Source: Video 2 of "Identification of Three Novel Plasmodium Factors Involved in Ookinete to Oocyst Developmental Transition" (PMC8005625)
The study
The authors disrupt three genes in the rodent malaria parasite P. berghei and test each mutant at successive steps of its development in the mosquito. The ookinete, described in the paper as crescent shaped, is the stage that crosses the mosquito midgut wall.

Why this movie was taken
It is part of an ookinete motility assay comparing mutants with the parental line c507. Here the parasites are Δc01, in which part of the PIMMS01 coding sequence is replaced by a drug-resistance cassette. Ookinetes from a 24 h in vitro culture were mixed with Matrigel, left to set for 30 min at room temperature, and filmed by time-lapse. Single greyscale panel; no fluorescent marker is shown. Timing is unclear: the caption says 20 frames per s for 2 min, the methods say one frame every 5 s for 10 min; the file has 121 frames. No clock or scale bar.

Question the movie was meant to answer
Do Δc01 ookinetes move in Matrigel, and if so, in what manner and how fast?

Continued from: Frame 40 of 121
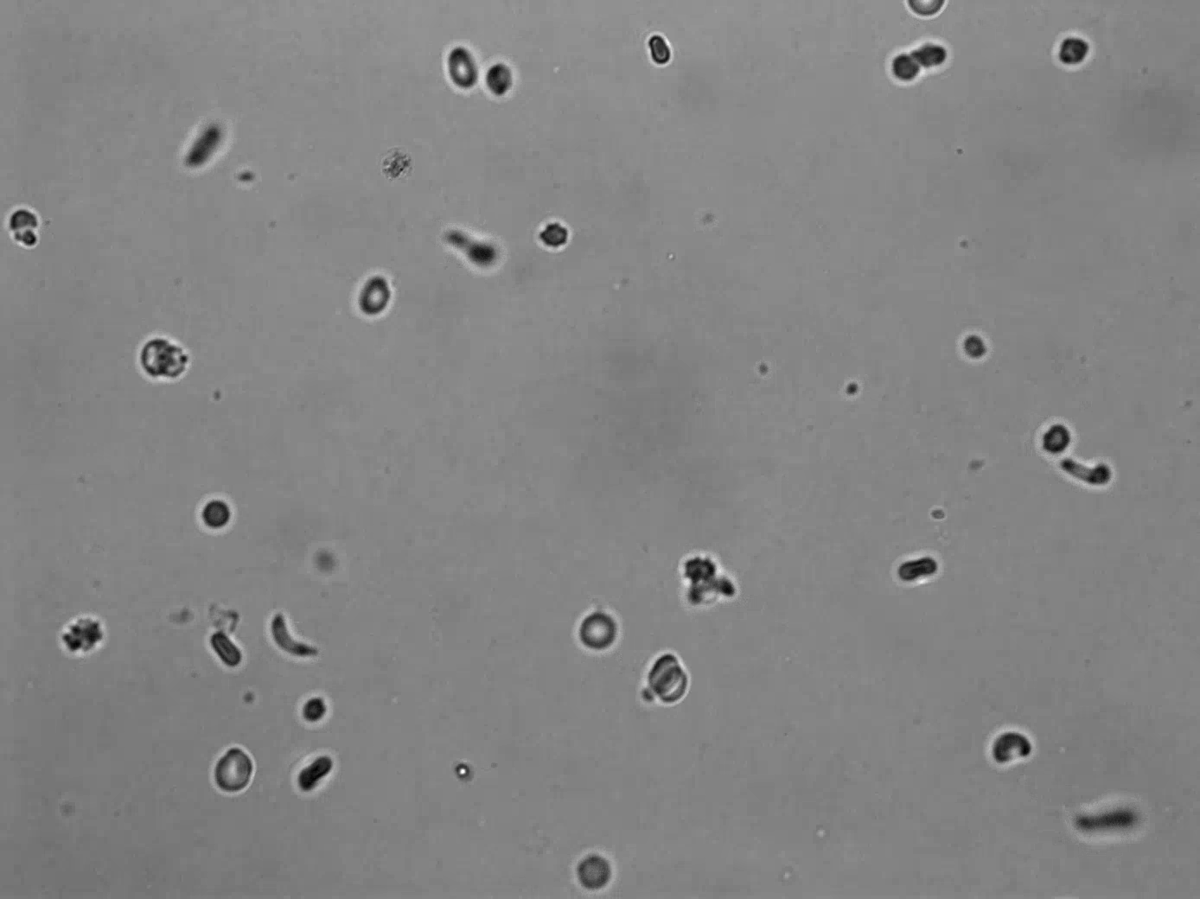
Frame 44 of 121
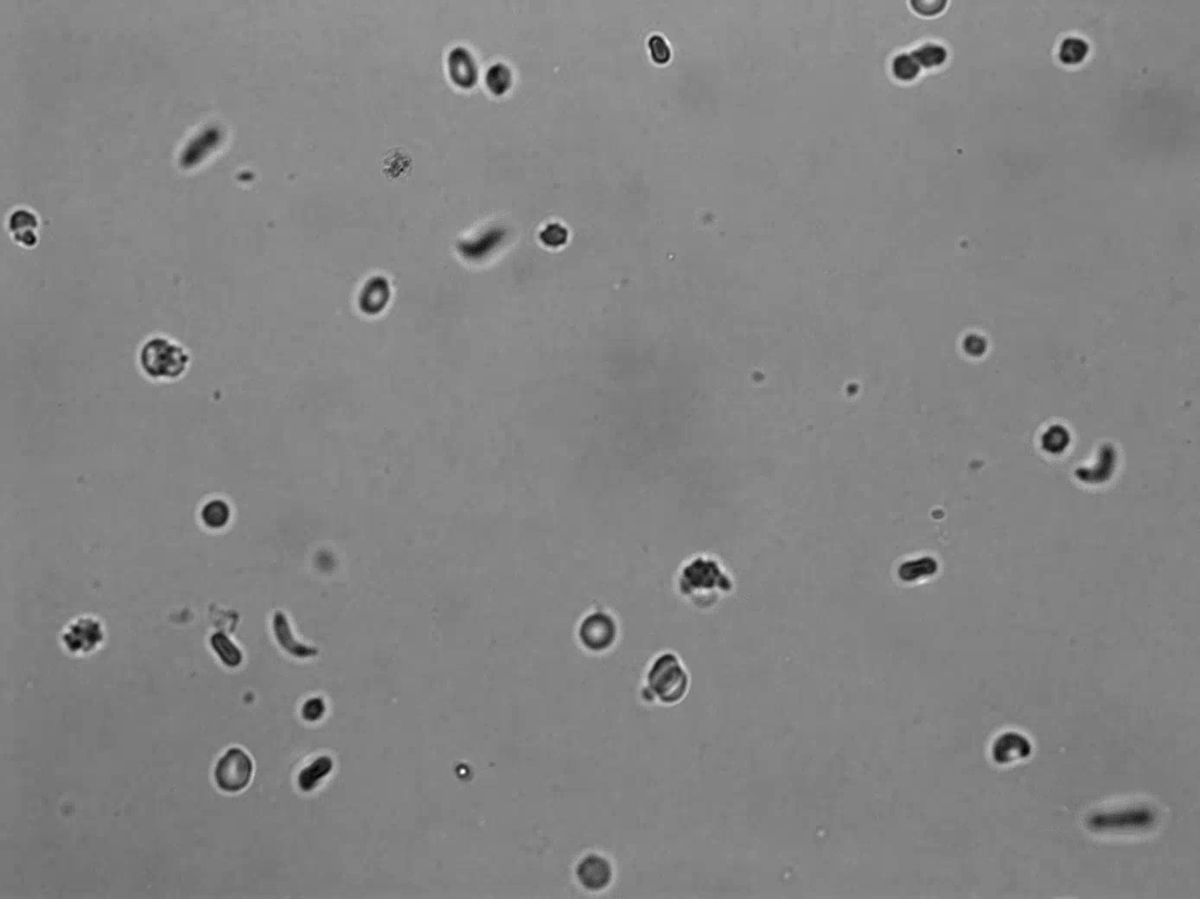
The elongated Δc01 parasite repeats an earlier sequence, suggesting that its gliding is cyclic. As around frames 12–18, its dark, rounded front opens into an arm while the narrow tail is drawn in. It ends as a shallow, blurred crescent pointing toward the nearby crenated cell, with little net advance. A recurrence after about 26–28 frames would be roughly 2.2–2.3 min at 5 s per frame, somewhat longer than the 1.6 ± 0.4 min helical period measured for wild-type ookinetes in Matrigel (PMC4286792), though two similar views do not prove one full turn.

The once-blurred parasite turns its heading by close to a right angle: its front swings sideways and its rear follows around the bend, advancing about a third of a body length. The tapered one glides straighter, gaining about a quarter of a body length, near 8 µm/min on the earlier assumptions.

The folded ookinete's front lobe slides under or over the crenated cell, whose outline looks larger and denser, while its rear lobe still shows at the side. Since the parasite first reached it, that cell has been drawn by about a third of its own width toward the parasite, so the two are probably coupled by touch or through the gel. The short one creeps; the slender crescent stays still.

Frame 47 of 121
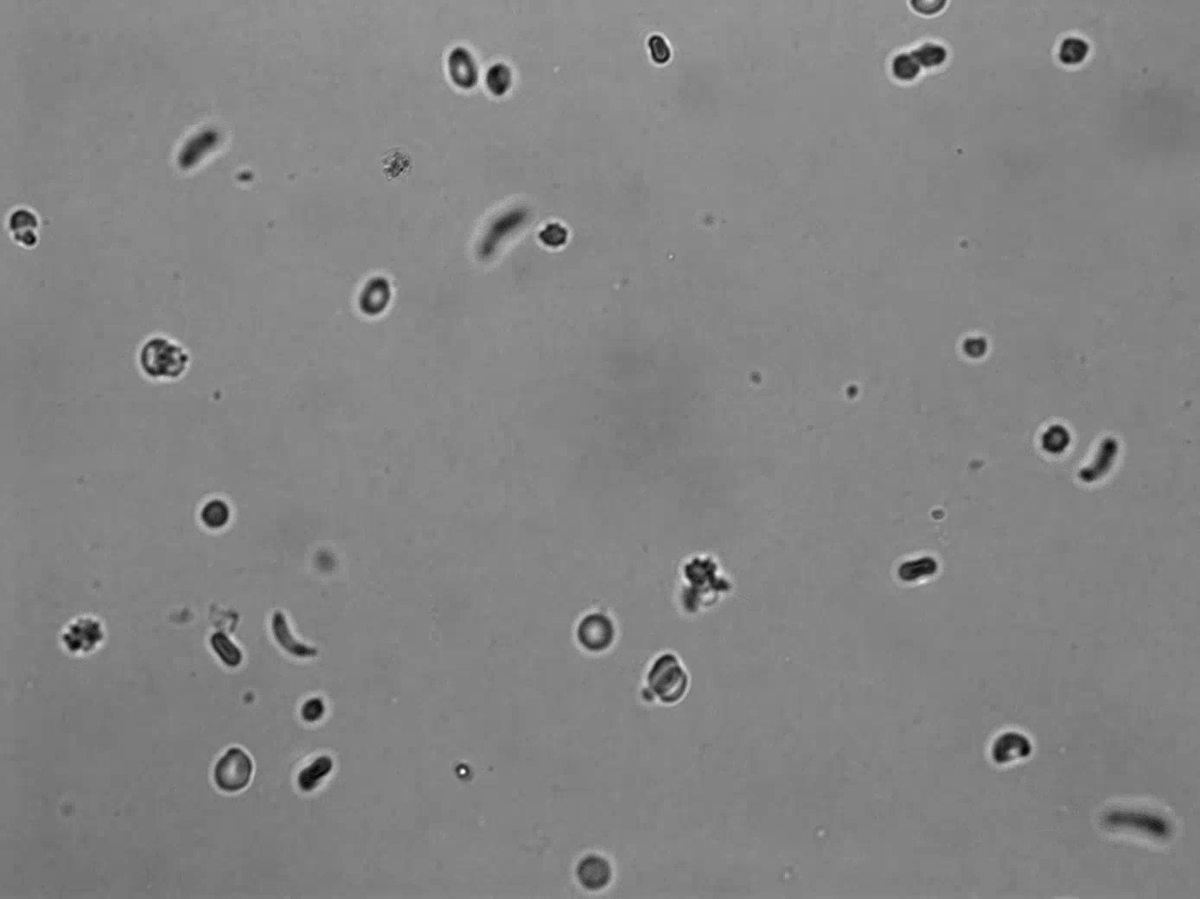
The elongated Δc01 parasite now turns rotation into clear progress. Its shallow crescent straightens, then bows the opposite way as the body advances about two-fifths of a body length and swings to a steeper heading beside the nearby crenated cell, which stays put. A rigid crescent rolling about half a turn in roughly 15 s, at 5 s per frame, would explain this. Active bending remains possible, and because the cell is blurred, it probably lies at another depth than the sharp crenated cell.

The folded ookinete's front reappears as a lobe growing from a different side of its crenated cell, whose outline becomes less dense. This fits passage over or under that cell, while the cell, still held off its original place, shows that the two remain coupled.

The tapered parasite gains about a quarter of a body length while arching from a rod, faster than before. The once-blurred parasite mainly straightens its hook, with little advance. The short one barely changes, and the slender crescent stays still, so activity still differs among cells.

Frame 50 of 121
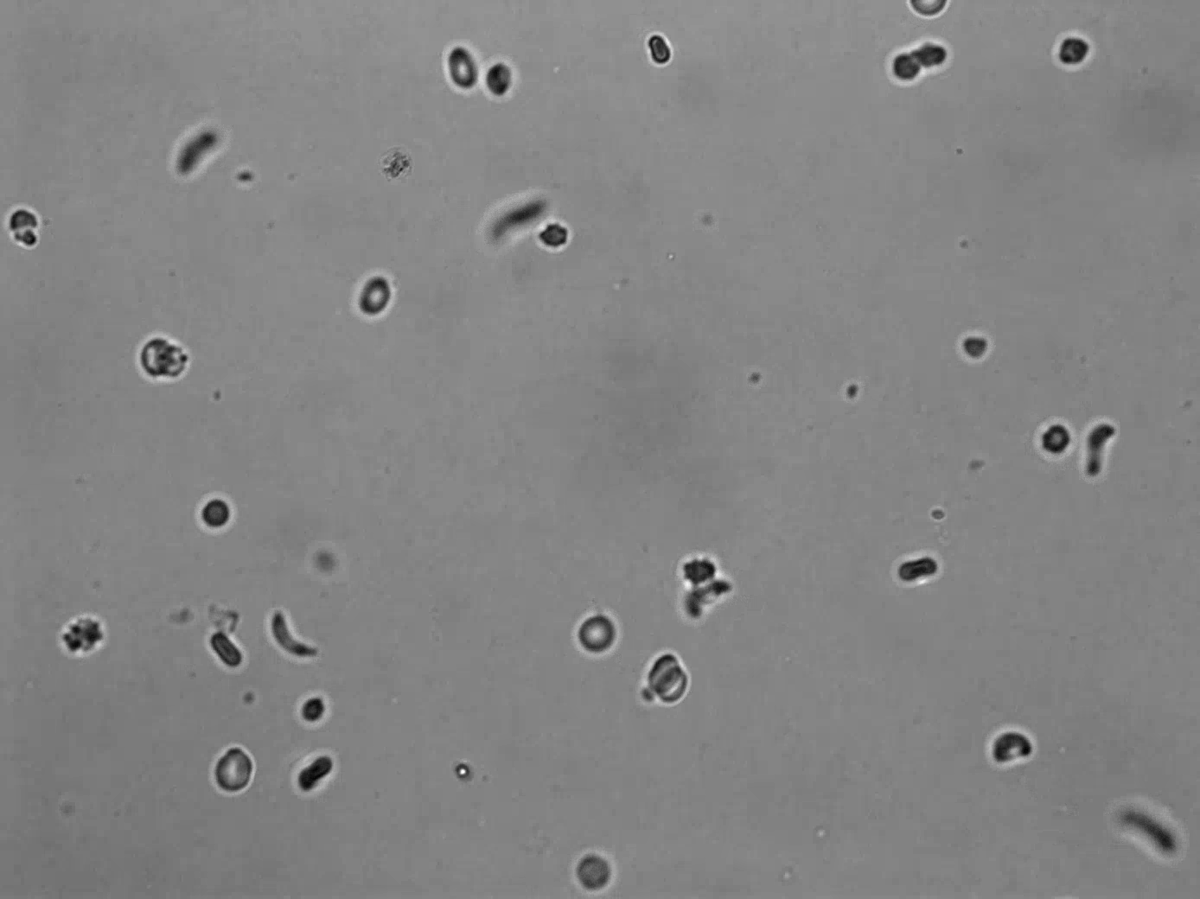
The Δc01 ookinetes keep gliding on curved paths, and the folded one now largely clears its obstacle. It draws away from the crenated cell as a bent body whose two lobes join into one arc, while that cell holds the displaced position it had been drawn to and regains a compact outline. The two lobes were therefore parts of one parasite, which passed over or under the cell while pulling on it by contact or through the gel.

The elongated parasite advances about a quarter of a body length, swinging round beside its neighbouring crenated cell without displacing it while its arch straightens. The tapered one gains about a fifth and veers to a steeper heading. Both paces fit roughly 8–12 µm/min on the earlier assumptions.

The once-blurred parasite moves more slowly, but its bend shifts from one end to the other and reverses. Rolling of a rigid crescent could contribute, yet such uneven bending also suggests some flexing. The short parasite barely changes, and the slender crescent stays still.

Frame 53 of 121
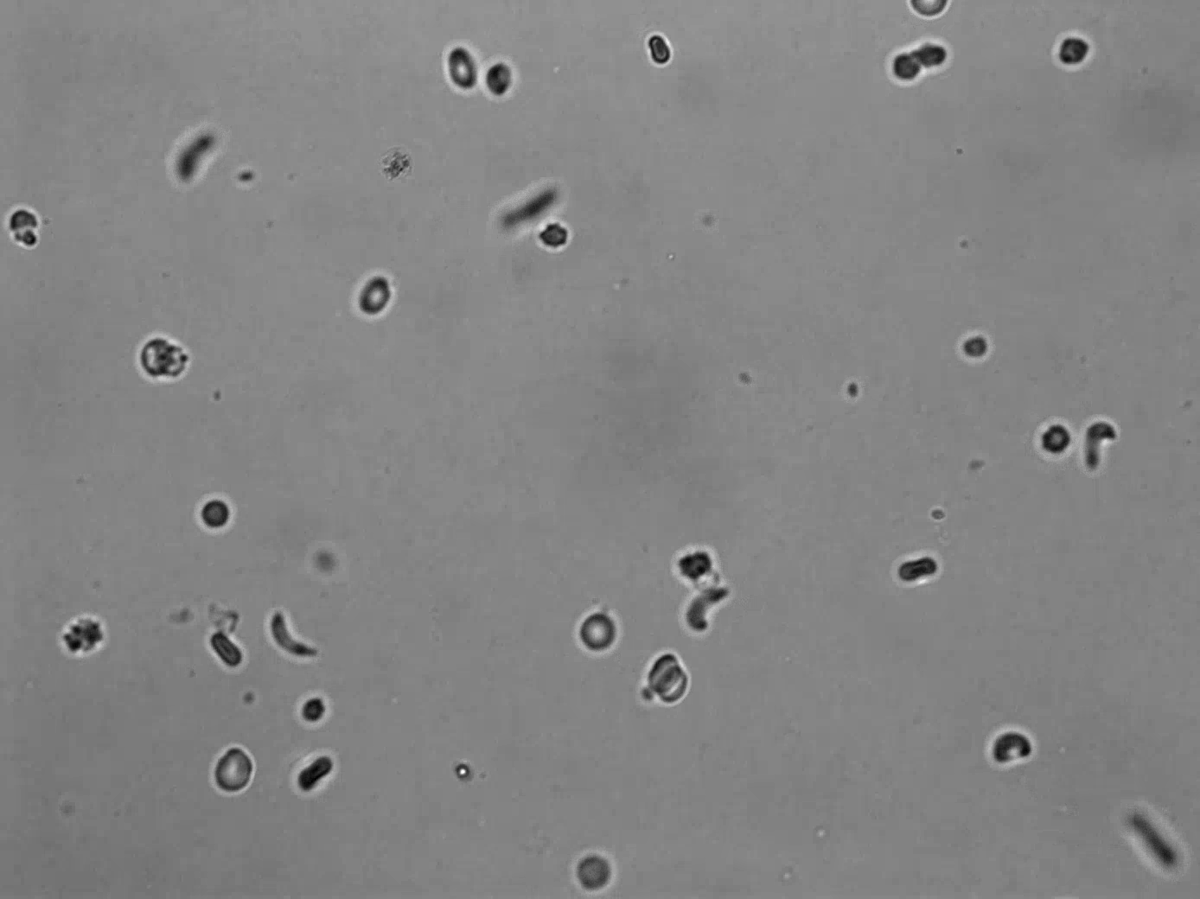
The folded Δc01 ookinete releases a strained neighbour as it glides free. Its rounded end extends away from the crenated cell, so that its bent body opens into a clear crescent, while that cell shifts the other way by about a third of its own width. Other red cells hold still, so gel drift cannot explain this. During contact the cell had been drawn toward the parasite by about the same distance, and it now returns close to where it first lay. Elastic recoil of the gel, or of a link between the two cells, is therefore the likeliest cause, although the parasite's rearward traction could add to it. Either way, gliding exerts force on the surroundings.

The elongated parasite advances about a quarter of a body length past its own, undisplaced crenated neighbour, roughly 10–12 µm/min on the earlier assumptions. It and the tapered parasite both straighten into rods, as rolling crescents would; the tapered one moves slightly less far. The once-blurred parasite tightens its front into a hook and draws its rear up a little. The short one shifts only slightly, and the slender crescent stays still.

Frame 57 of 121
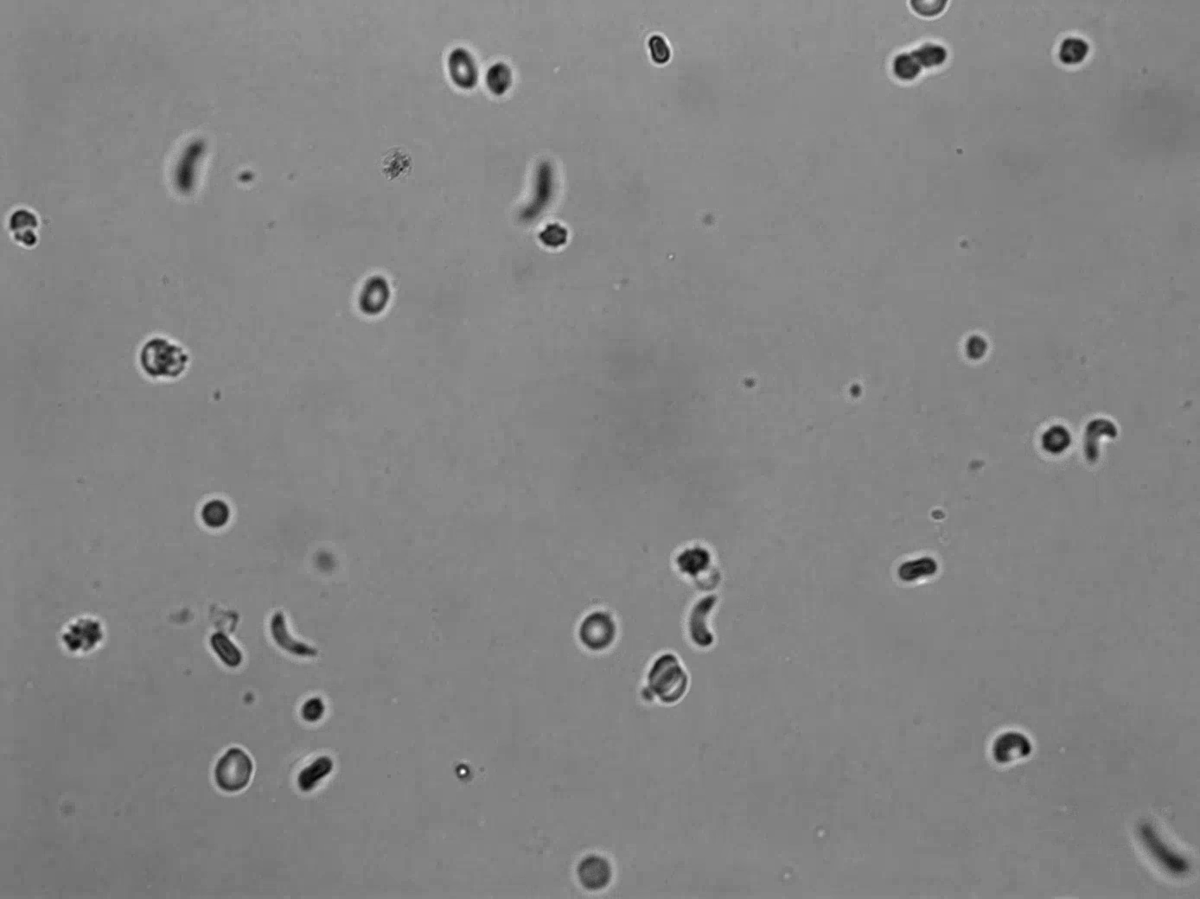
The elongated Δc01 ookinete steers through the gel while advancing. Its front swings roughly 45° away from its old heading as its body bends, then its rear draws in behind, for a net gain of about a quarter of a body length. The nearby crenated cell stays put, so it was not visibly pushed. Rolling of a rigid crescent could produce the new arch, but the rear following the front suggests the parasite is also tracking a curved path.

The folded ookinete pulls further from its crenated neighbour and opens into a clean crescent, advancing about a third of a body length. It leaves exposed a pale, rounded body beside that cell, possibly a red-cell ghost. The neighbour shifts only slightly more in the opposite direction, which fits a coupling that is ending.

The tapered parasite bows again and gains about a fifth of a body length, roughly 6–7 µm/min on the earlier assumptions. The short one resumes slow advance and turns slightly. The once-blurred parasite keeps its hook while its rear creeps up; the slender crescent stays paused.

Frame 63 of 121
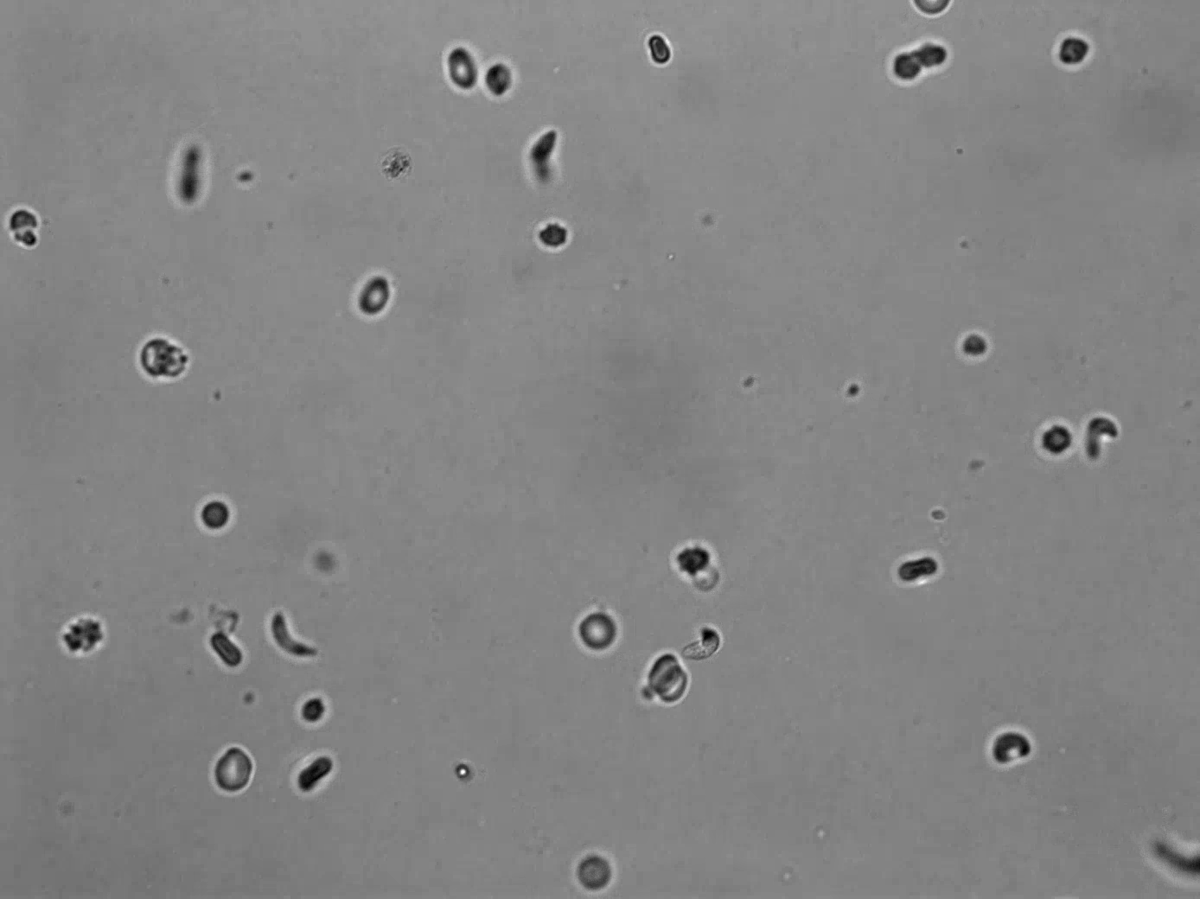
The Δc01 ookinetes keep combining thrust with sharp turns. The folded parasite leaves its crenated neighbour, which now stays put, supporting the idea that their coupling has ended. Its crescent first foreshortens to a dark, rounded end, then a pale, tapered arm opens sideways toward the next red cell, making a hook. This probably reflects tilting along the optical axis as the curved body rolls, though active bending could contribute. The red cell is not displaced.

The elongated ookinete gains about half a body length, roughly 11 µm/min on the earlier assumptions, as its bent tail straightens behind the front. Its leading half then sharpens while the rear stays blurred, so the cell is probably climbing or descending through the gel. The tapered one bows again while its rear advances about a third of a body length and its front leaves the field.

The short parasite straightens and creeps. The once-blurred and slender parasites are essentially paused, so gliding remains intermittent and uneven among cells.

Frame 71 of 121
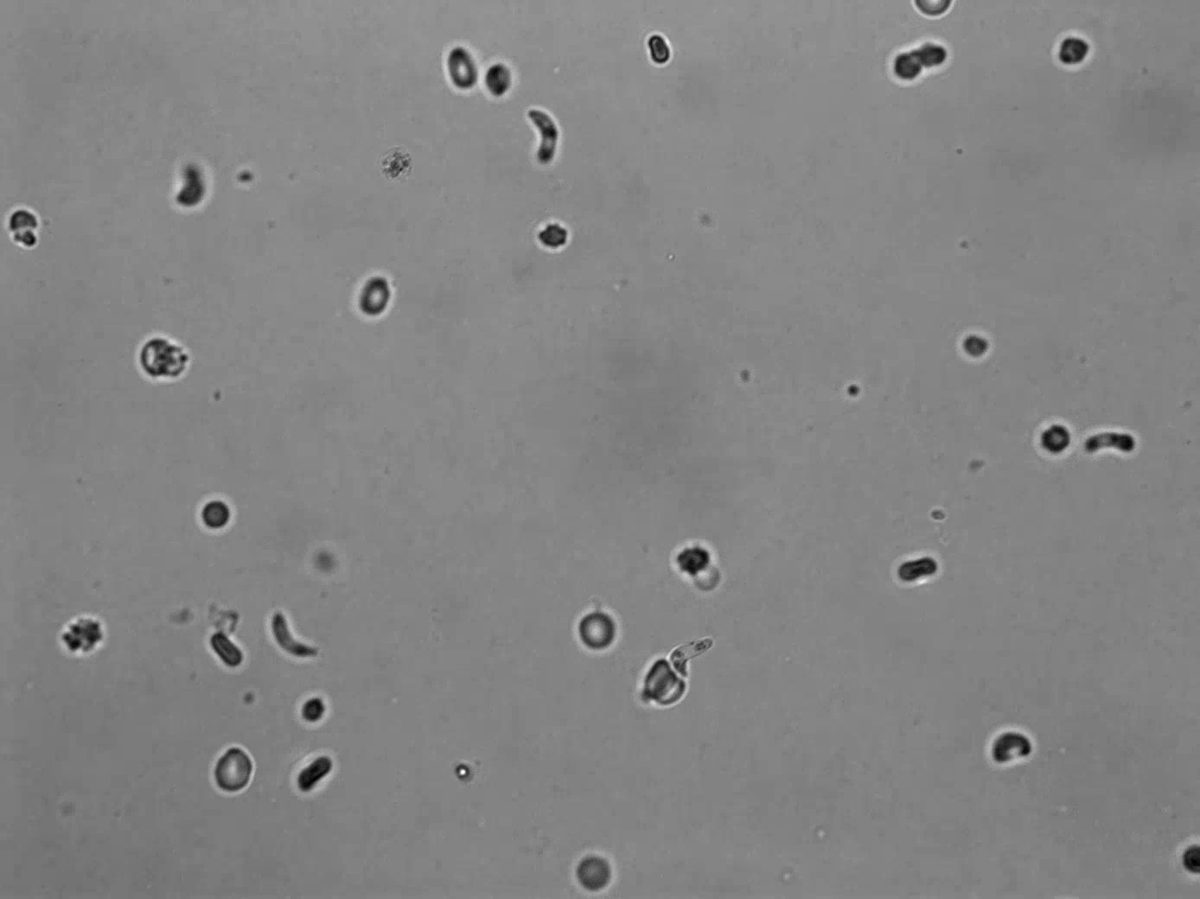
The folded Δc01 ookinete now presses on, or overlaps, the red cell ahead. Its hook opens into a straight rod, then its narrow front reaches the cell margin and bends along it. The red cell's outline becomes notched and angular while its centre barely shifts. Because both are in sharp focus, local deformation by the parasite's thrust is likely, though optical overlap could mimic some of this; nothing shows entry.

The once-blurred parasite ends its pause: its tight hook opens into a shallow arch as the front advances away from the crenated cell and the rear draws up. Its stall was therefore temporary. The elongated ookinete swings from taper to crescent with its rear now sharp, fitting a roll that levels the body, and gains about a third of a body length, roughly 5–7 µm/min on the earlier assumptions. The short one shortens into a comma, probably tilting, with little gain at its front. The tapered one has nearly left the field, and the slender crescent stays paused.

